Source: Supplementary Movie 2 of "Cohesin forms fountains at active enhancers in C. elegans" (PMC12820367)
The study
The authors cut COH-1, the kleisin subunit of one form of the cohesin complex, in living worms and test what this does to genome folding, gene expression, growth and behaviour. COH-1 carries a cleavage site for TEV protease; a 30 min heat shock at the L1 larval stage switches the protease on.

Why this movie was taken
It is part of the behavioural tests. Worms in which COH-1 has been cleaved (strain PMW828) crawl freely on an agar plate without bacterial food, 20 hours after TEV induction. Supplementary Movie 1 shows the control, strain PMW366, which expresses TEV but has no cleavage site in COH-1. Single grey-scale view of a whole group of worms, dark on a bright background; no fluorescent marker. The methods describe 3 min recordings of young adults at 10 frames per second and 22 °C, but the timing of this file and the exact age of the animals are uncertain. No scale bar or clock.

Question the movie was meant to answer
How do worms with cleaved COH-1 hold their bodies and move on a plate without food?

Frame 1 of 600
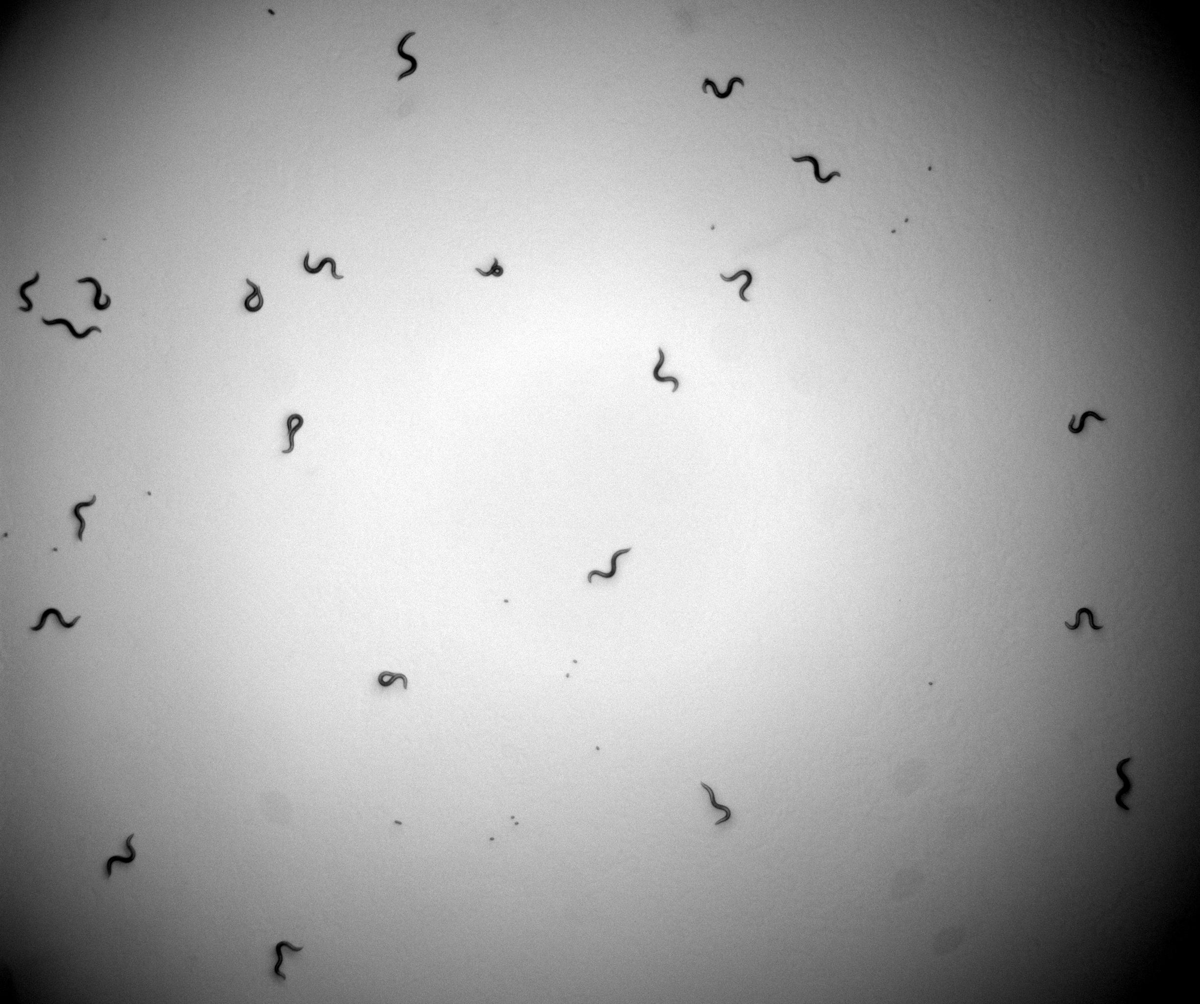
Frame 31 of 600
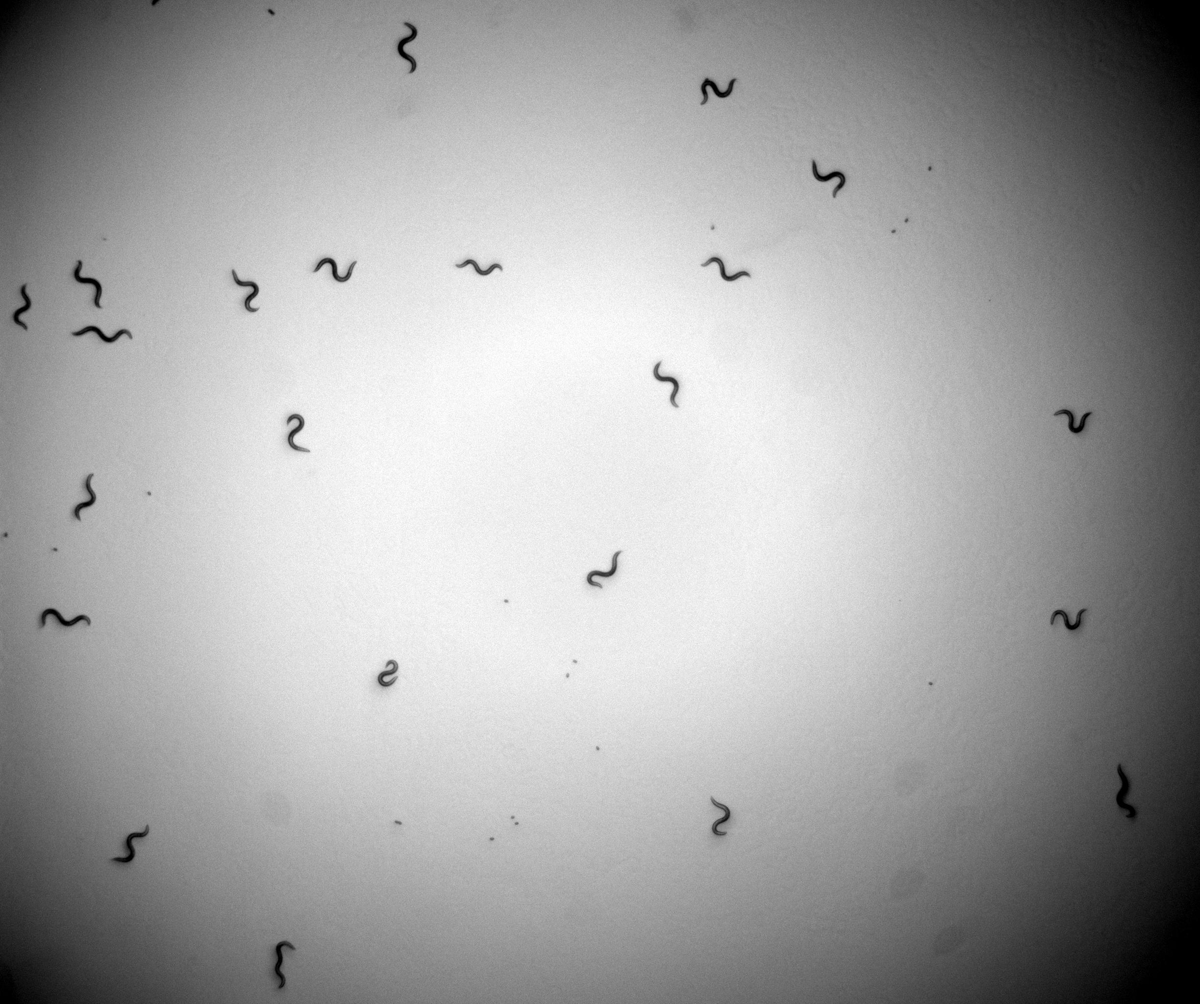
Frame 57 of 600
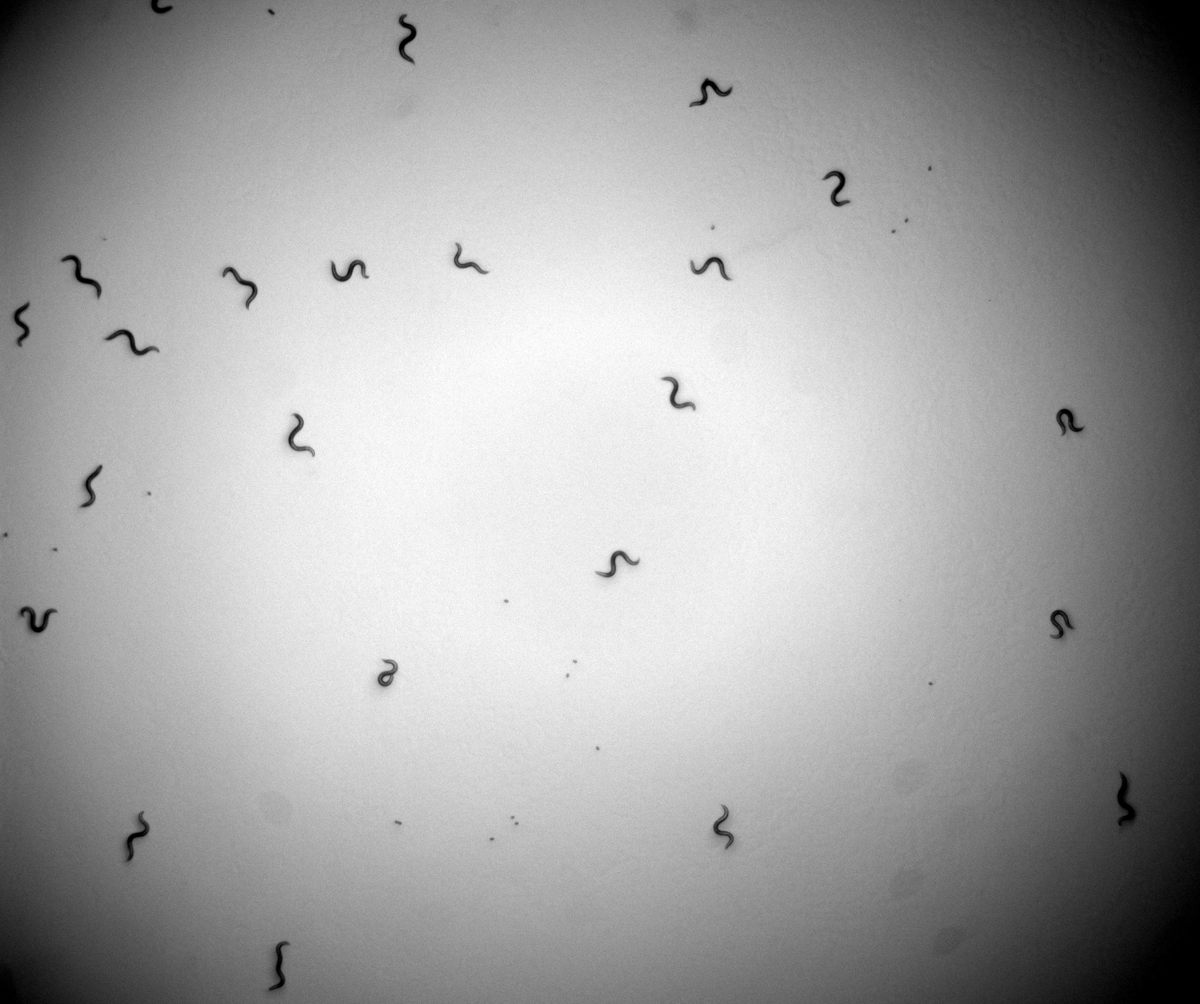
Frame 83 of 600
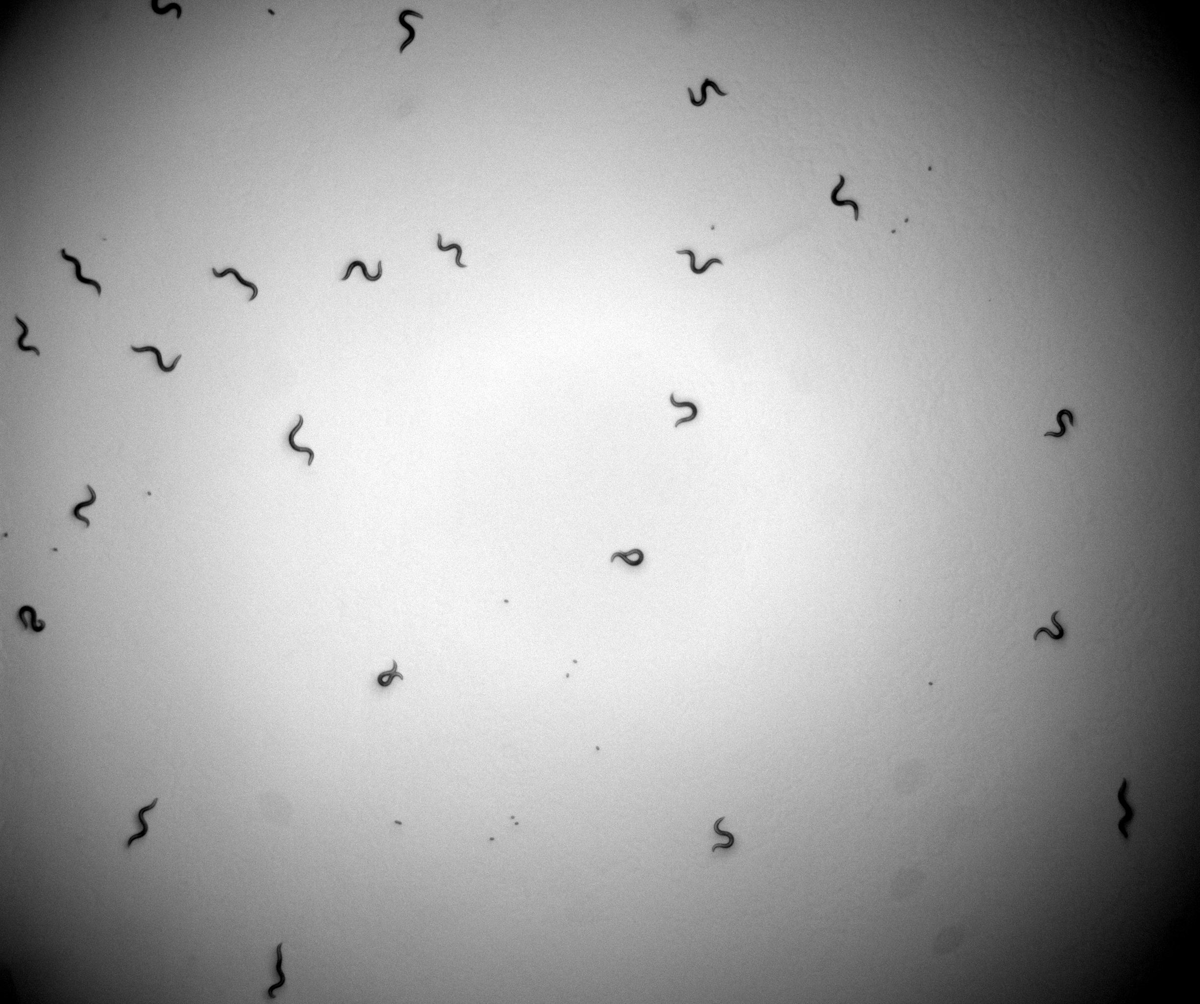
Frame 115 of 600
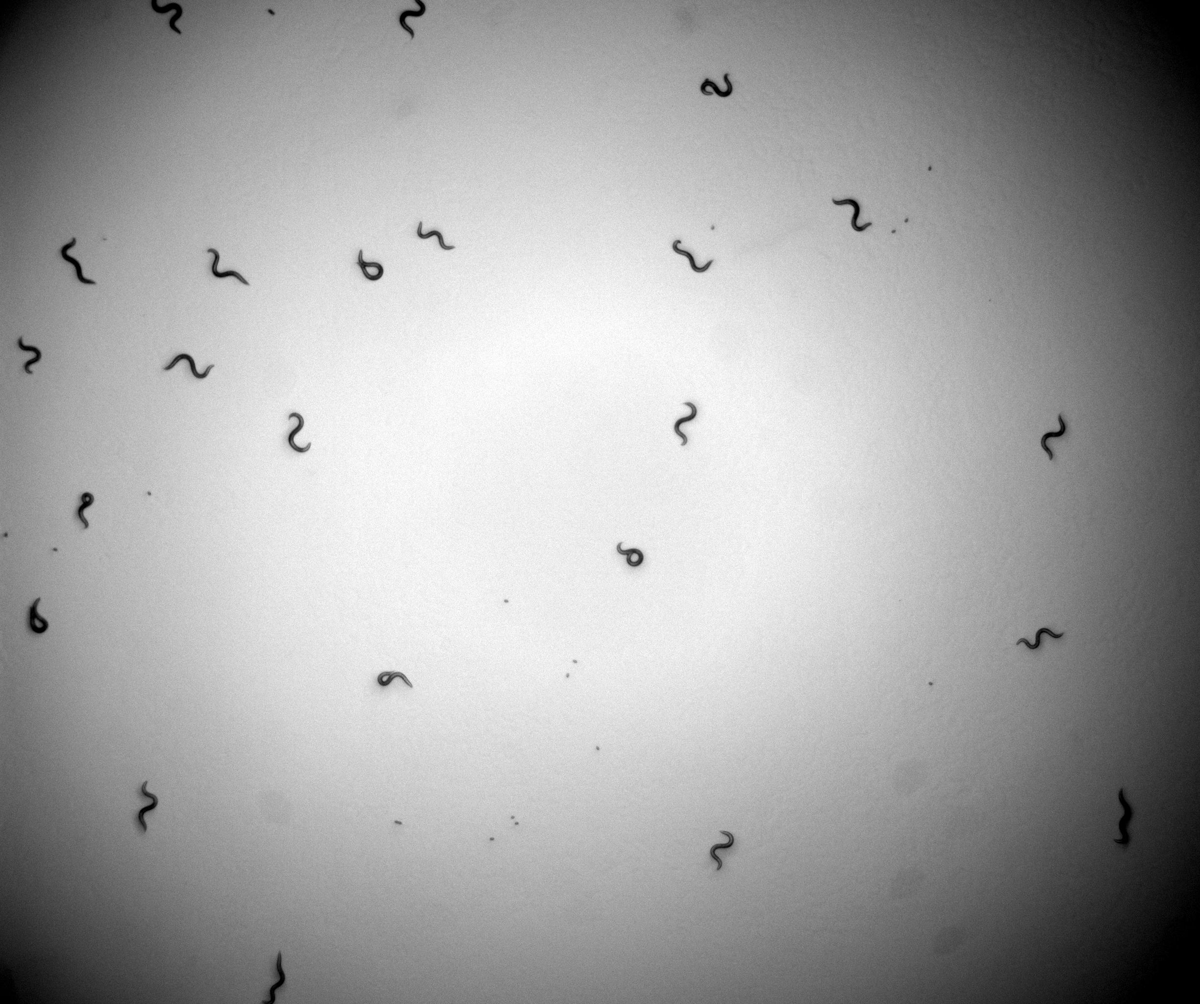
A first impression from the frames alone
Slow rhythm and deep bends could come from one changed parameter: a bend-switching threshold set too high. Seen: the same animals bend too deeply and cycle slowly (about 60 frames per wave against about 26 in the control, assuming equal frame rates). Notes 3 to 20 looked for a transmitter defect that gives both and found none that fits alone. Inference: if each segment changes bending side only when curvature reaches a set point, raising that point would deepen bends and lengthen the cycle together, and coils would be cycles in which the point is never reached in time. An alternative is a load-type gait: C. elegans in more resistive surroundings is known to undulate more slowly, so a different plate surface, water film or body size could contribute.

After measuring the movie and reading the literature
Deep, slow bending needs more than one change
In one film, worms without COH-1 bend about 1.5 times deeper and cycle about 2.3 times slower than controls, and in 19 of 21 tracks their curvature also changes more slowly at each switch of side, which a raised bend-switching threshold alone would not produce in a standard model.

What cannot be tested here comes first: there is one film per strain, no recorded clock, no shared plate and no perturbation. The phenotype is seen; its mechanism is inferred.

A crawling worm bends each part of its body to one side, then the other. The first reader proposed that in animals with cleaved COH-1 the switch comes only at a larger bend, making bends both deeper and slower through one change.

The observation holds. Midbody half cycles are longer than the control median in 21 of 21 mutant tracks and bends deeper in 20 of 21; tracks may be fragments of the same animal. Overall, half cycles are 2.32 times longer and bends 1.56 times deeper; in length-matched animals 2.06 and 1.47.

The proposed test, a link between half-cycle duration and depth, is positive in mutants (r = 0.53) but equally in control (0.59). On long runs the mutant value (0.62) is no higher than in phase-scrambled signals (0.66), while the control (0.65) exceeds its own (0.37). It does not single out a raised threshold.

A sharper test is how fast curvature changes as the body passes through straight. In a threshold-switch oscillator like that of PMC8560089, raising only the threshold leaves this rate at 0.97-1.17 of control in my simulations. It falls to 0.68 [0.58-0.78], below the control median in 19 of 21 tracks. Against this, two tracks keep a normal rate despite deep bends, and the drop is weaker in the anterior body (0.82, 19 of 23). A slower time constant alone deepens bends by at most 1.26; raising both by 1.5 comes close in two of five parameter sets. I infer two changes, at about 55%. The argument needs equal frame rates, which the paper's speeds support but do not prove.

Coils are mixed. Eighteen of 55 mutant episodes followed backward waves, against none of 30 in control; 37 did not, so unfinished bends remain possible for those.

A rival stays open: mutants fall on the extrapolated control relation between slowness and depth (0.99 [0.80-1.14]), though at matched duration they are somewhat deeper at two of three positions, and fed worms in the paper are slow with shallow bends.

The paper already reports deeper bends and lower speed (Fig. 6) and plots lower crawling frequency beside higher amplitude (Fig. S14). What is left as new is a modest split of a known phenotype into depth and rate.

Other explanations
1. Raised threshold alone. FOR: deeper and slower together; positive duration-depth correlation; some sets reach duration 2.2-2.4 with peak 1.7-2.1; tracks 11 and 38 fit. AGAINST: rate slower in 19 of 21 midbody tracks; correlation as strong in control and no stronger than scrambled signals in mutants. Planted threshold jitter gives log-log slope 1.1-1.2, unchanged when the deepest bends are dropped (1.20-1.24); observed 0.53 [0.30-0.74] mutant, 0.78 [0.54-1.02] control. This slope test is weak, since cycle-to-cycle jitter need not mirror a strain difference. About 12%. A raised threshold as one of two changes is included in the best explanation.
2. Higher load or time constant alone. FOR: rate down, period up; PMC8560089 describes lower frequency and larger curvature with viscosity. AGAINST: simulated time-constant increases deepen bends by at most 1.26x, observed 1.56; waves per body barely change; track/wave speed 0.95 vs 0.78 shows no extra slip (coarse measure); the paper finds higher curvature over 15 replicates, also on food. Surface is uncontrolled here. About 8%.
3. Body size. Survives length matching; paper reports a very small volume difference. About 3%.
4. A slower state on one shared slowness-depth relation. FOR: mutants sit on the extrapolated pooled control law (residual ratio 0.99 [0.80-1.14] midbody, 0.97 posterior, 0.91 anterior). AGAINST: fed animals in the paper are slow with shallower bends (Fig. 6c,e); at matched duration mutants are deeper, 1.22 [1.15-1.32] anterior, 1.14 [1.03-1.28] midbody, though 1.09 [0.99-1.25] posterior is unclear. About 17%.
5. Unequal frame rates. Cannot change depth, could remove the rate effect. About 5%.

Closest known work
PMC12820367 (source, opened): nearest for the phenotype. Same animals; deeper bends, lower crawling frequency and speed plotted; no account of the rhythm.
PMC8560089 (opened): nearest for the mechanism. Threshold-switch relaxation oscillator for the C. elegans head, with load dependence; no cohesin.
PMC7986531 (opened): GABA transmission mutants undulate more slowly, with threshold-based proprioceptive models; deeper bends not seen in passages read.
PMC6150489 (opened): activated RHO-1 in cholinergic neurons gives exaggerated bends and poor dispersal, described as hyperactive; no half-cycle analysis in passages read.
PMC12520774 (opened): flp-15 mutants have deeper bends; cycle rate not seen in passages read.
PMC4277086 (abstract only): shorter, slower waves in resistive media.
Left as new: only the split of the known phenotype into depth and curvature rate, and the finding that the proposed correlation test does not discriminate.

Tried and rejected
The reader's correlation test: positive but not diagnostic. Side-specific depth: depth and duration asymmetry correlate in control (midbody rho 0.81) but not clearly in mutant (rho 0.37, p = 0.22, 13 tracks). Coils as cycles that never reach the set point: 18 of 55 mutant coil episodes followed backward waves (0 of 30 in control), 37 of 55 did not; two viewed closely, one long turn after a reversal and one begun in forward waves. The 37 leave the reader's coil idea open. The coil flag also catches contacts. Coil frames are excluded, which drops some deep bends; a simulated cut on deep peaks removed few cycles and did not change the planted slope, but this imitates real coil loss only loosely. Waveform preservation failed anteriorly (shape 1.16 [1.07-1.21]). Views 33 and 34 used the wrong crop and were not used for coils. Not tried: recovering coiled skeletons, fitting parameters per worm, merging track fragments into animals.

